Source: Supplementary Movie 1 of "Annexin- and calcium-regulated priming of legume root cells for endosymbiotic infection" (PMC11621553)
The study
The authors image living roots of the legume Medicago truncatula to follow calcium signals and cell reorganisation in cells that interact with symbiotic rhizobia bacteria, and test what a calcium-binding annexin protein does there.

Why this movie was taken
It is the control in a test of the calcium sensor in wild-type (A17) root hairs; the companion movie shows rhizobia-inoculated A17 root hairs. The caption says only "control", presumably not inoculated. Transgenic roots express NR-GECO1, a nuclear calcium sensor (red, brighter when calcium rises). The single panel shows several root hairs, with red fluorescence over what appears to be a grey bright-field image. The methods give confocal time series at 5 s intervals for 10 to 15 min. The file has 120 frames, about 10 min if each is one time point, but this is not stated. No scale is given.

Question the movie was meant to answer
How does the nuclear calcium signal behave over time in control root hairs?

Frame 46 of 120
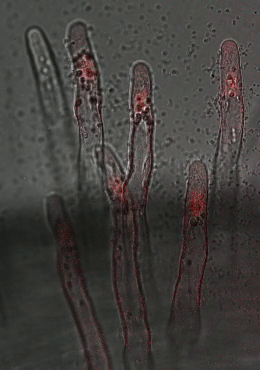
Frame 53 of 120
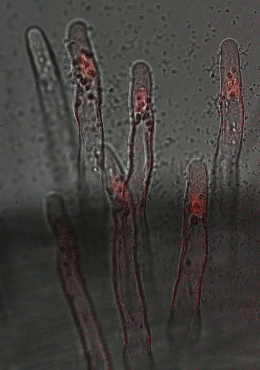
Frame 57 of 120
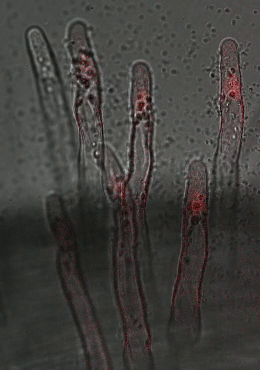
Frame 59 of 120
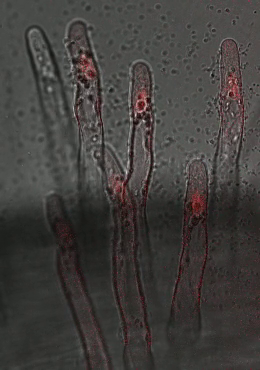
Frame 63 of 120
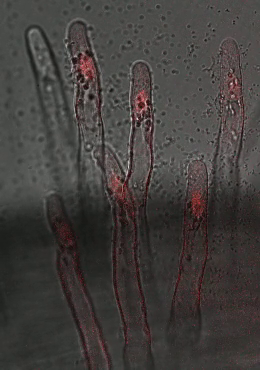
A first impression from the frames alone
The nuclear brightenings near frames 48 and 63 coincide with loss of the ring-rimmed body. In the frames, a ring-rimmed body sits in the signal at frame 46, is obscured by a filled, brighter signal at 48, is clear again at 62, is lost at 63 as the signal fills in, and returns by 65-68. The notes treat 48 as a calcium transient and 63-66 as a weaker one. Inference: a dark body moving out of the light path, or a nucleus turning, could expose more fluorescence and mimic a rise. Alternatively, a real rise could mask the body, or nuclear shape could change with calcium. The frame 14 rise, with the ring still visible, would then be better calcium evidence than the larger one at 48.

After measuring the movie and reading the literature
Nuclear flash is not a moving body's shadow
In one uninoculated root hair the nuclear calcium sensor brightened briefly even where a dark round body never lay, so the body moving aside does not explain it, although the nucleus region was itself rearranging and a second, weaker flash fell during a focus change.

This control movie shows uninoculated Medicago root hairs with a nuclear calcium sensor. The first reader noticed that in one hair two brightenings, near frames 48 and 63, coincide with the apparent loss of a round ring-rimmed body, and asked whether the body moving aside could fake a calcium rise. What cannot be tested comes first: there is no calcium-insensitive marker, no z-stack and no raw channels, so calcium as the cause stays an inference.

The brightenings are present (42 to 68 over frames 46-48; 40 to 60 over 61-63). The body is not lost in either: in bright field it is a displaced disc at 48 and a paler disc at 63. Its contrast does halve at 47-48 and fall by about a third at 63, and added red hides its rim.

If uncovering were the cause, mainly pixels once covered should gain. They do not, in 2 of 2 events. At 48, pixels far from the body rise 40 to 66, and all 19 of these whose bright field did not change rise. The gain is greatest at the end farthest from the body. Another hair flashes more strongly at 42-44 with its bodies in place. In the inoculated movie 53 of 53 spikes brighten pixels whose bright field is unchanged.

One measurement goes against a tidy answer. At 46-48 the bright field inside this nucleus region changes more than in 90-97% of frame steps, while the tip and shaft are ordinary, and the change starts before the flash. So a turning or shifting nucleus could contribute. I still favour a real spontaneous spike (about 75%) because the signal returns within two to three frames while the body's contrast stays low.

The event at 63 is undecided. Other nuclei rise with it and stay up, and bright field steps in the medium and other hairs, suggesting refocusing. But hair A's own bright field changes no more than usual then. It scores 0.20 by the authors' formula, below their 0.3 cut; frames 14 and 48 score 0.39 and 0.50. So frame 14 is not clearly better evidence than 48.

The paper already plots residual spiking in 7 of 51 control hairs and discusses it in review; with two peaks this nucleus would count as non-spiking. A review has already warned that motion distorts such signals. Seen: whole-nucleus brightening of one hair, with a small local rearrangement at 48. Untested: what caused either. Nothing wider than this hair is claimed; the result is ordinary.

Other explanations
1. Body uncovers nucleus: about 4%. Contradicted in 2 of 2 events by body-free pixels and by the body still being present. Hair B's larger flash at 42-44 occurs with its dark bodies in place.
2. Nucleus turns or shifts in z: about 18% as main cause at 48. For: local bright-field change and early contrast dip. Against: x1.33 total gain that fades within about 2-3 frames while body contrast stays low; red gain does not follow bright-field gain (r = -0.33).
3. Focus step: not seen at 48; about 45-50% as main cause at 63, with hair A's own ordinary bright field against it.
4. Calcium rise moves the body or nucleus: about 3%. The change starts before the rise and 53 of 53 spikes in movie 2 show no accompanying change.
5. Saturation: 0 pixels at or above 250 at 48 and 63; 2 at 14.

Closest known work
Nearest: PMC11621553 (source, opened): same movie; already reports occasional spiking in control hairs; does not discuss movement of bodies. PMC6539980 (opened by passages): review saying motion in and out of focus and nuclear movement alter signals in static regions, and asking whether streaming is related to calcium release; different in using a ratiometric sensor and not treating a body over the nucleus. PMC5835324 (opened by passages): introduces NR-GECO1 in Medicago root hairs, intensity-only, basal signal recorded before Nod factor; no movement test found. PMC3982112 (opened): no passage on calcium. PMC11839481 (abstract only, not opened): spontaneous oscillations from a mutant channel. What is left as new: only a frame-level check of one hair, no biological result.

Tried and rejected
Unconstrained disc tracker jumped to vesicles; motion-penalised path used, still wrong around 9-17. Whole-movie correlation of body contrast with brightness: not significant. Saturation and a whole-field focus step rejected at 48; a local nuclear rearrangement at 48 was NOT rejected. My earlier statement that focus is the favoured cause at 63 is withdrawn to 'cannot tell' because hair A's own bright field is ordinary then. The other hairs' single threshold crossings (D 102, F 54) are weak (72% and 60% of bright-field-unchanged pixels rising) and not counted as spikes.

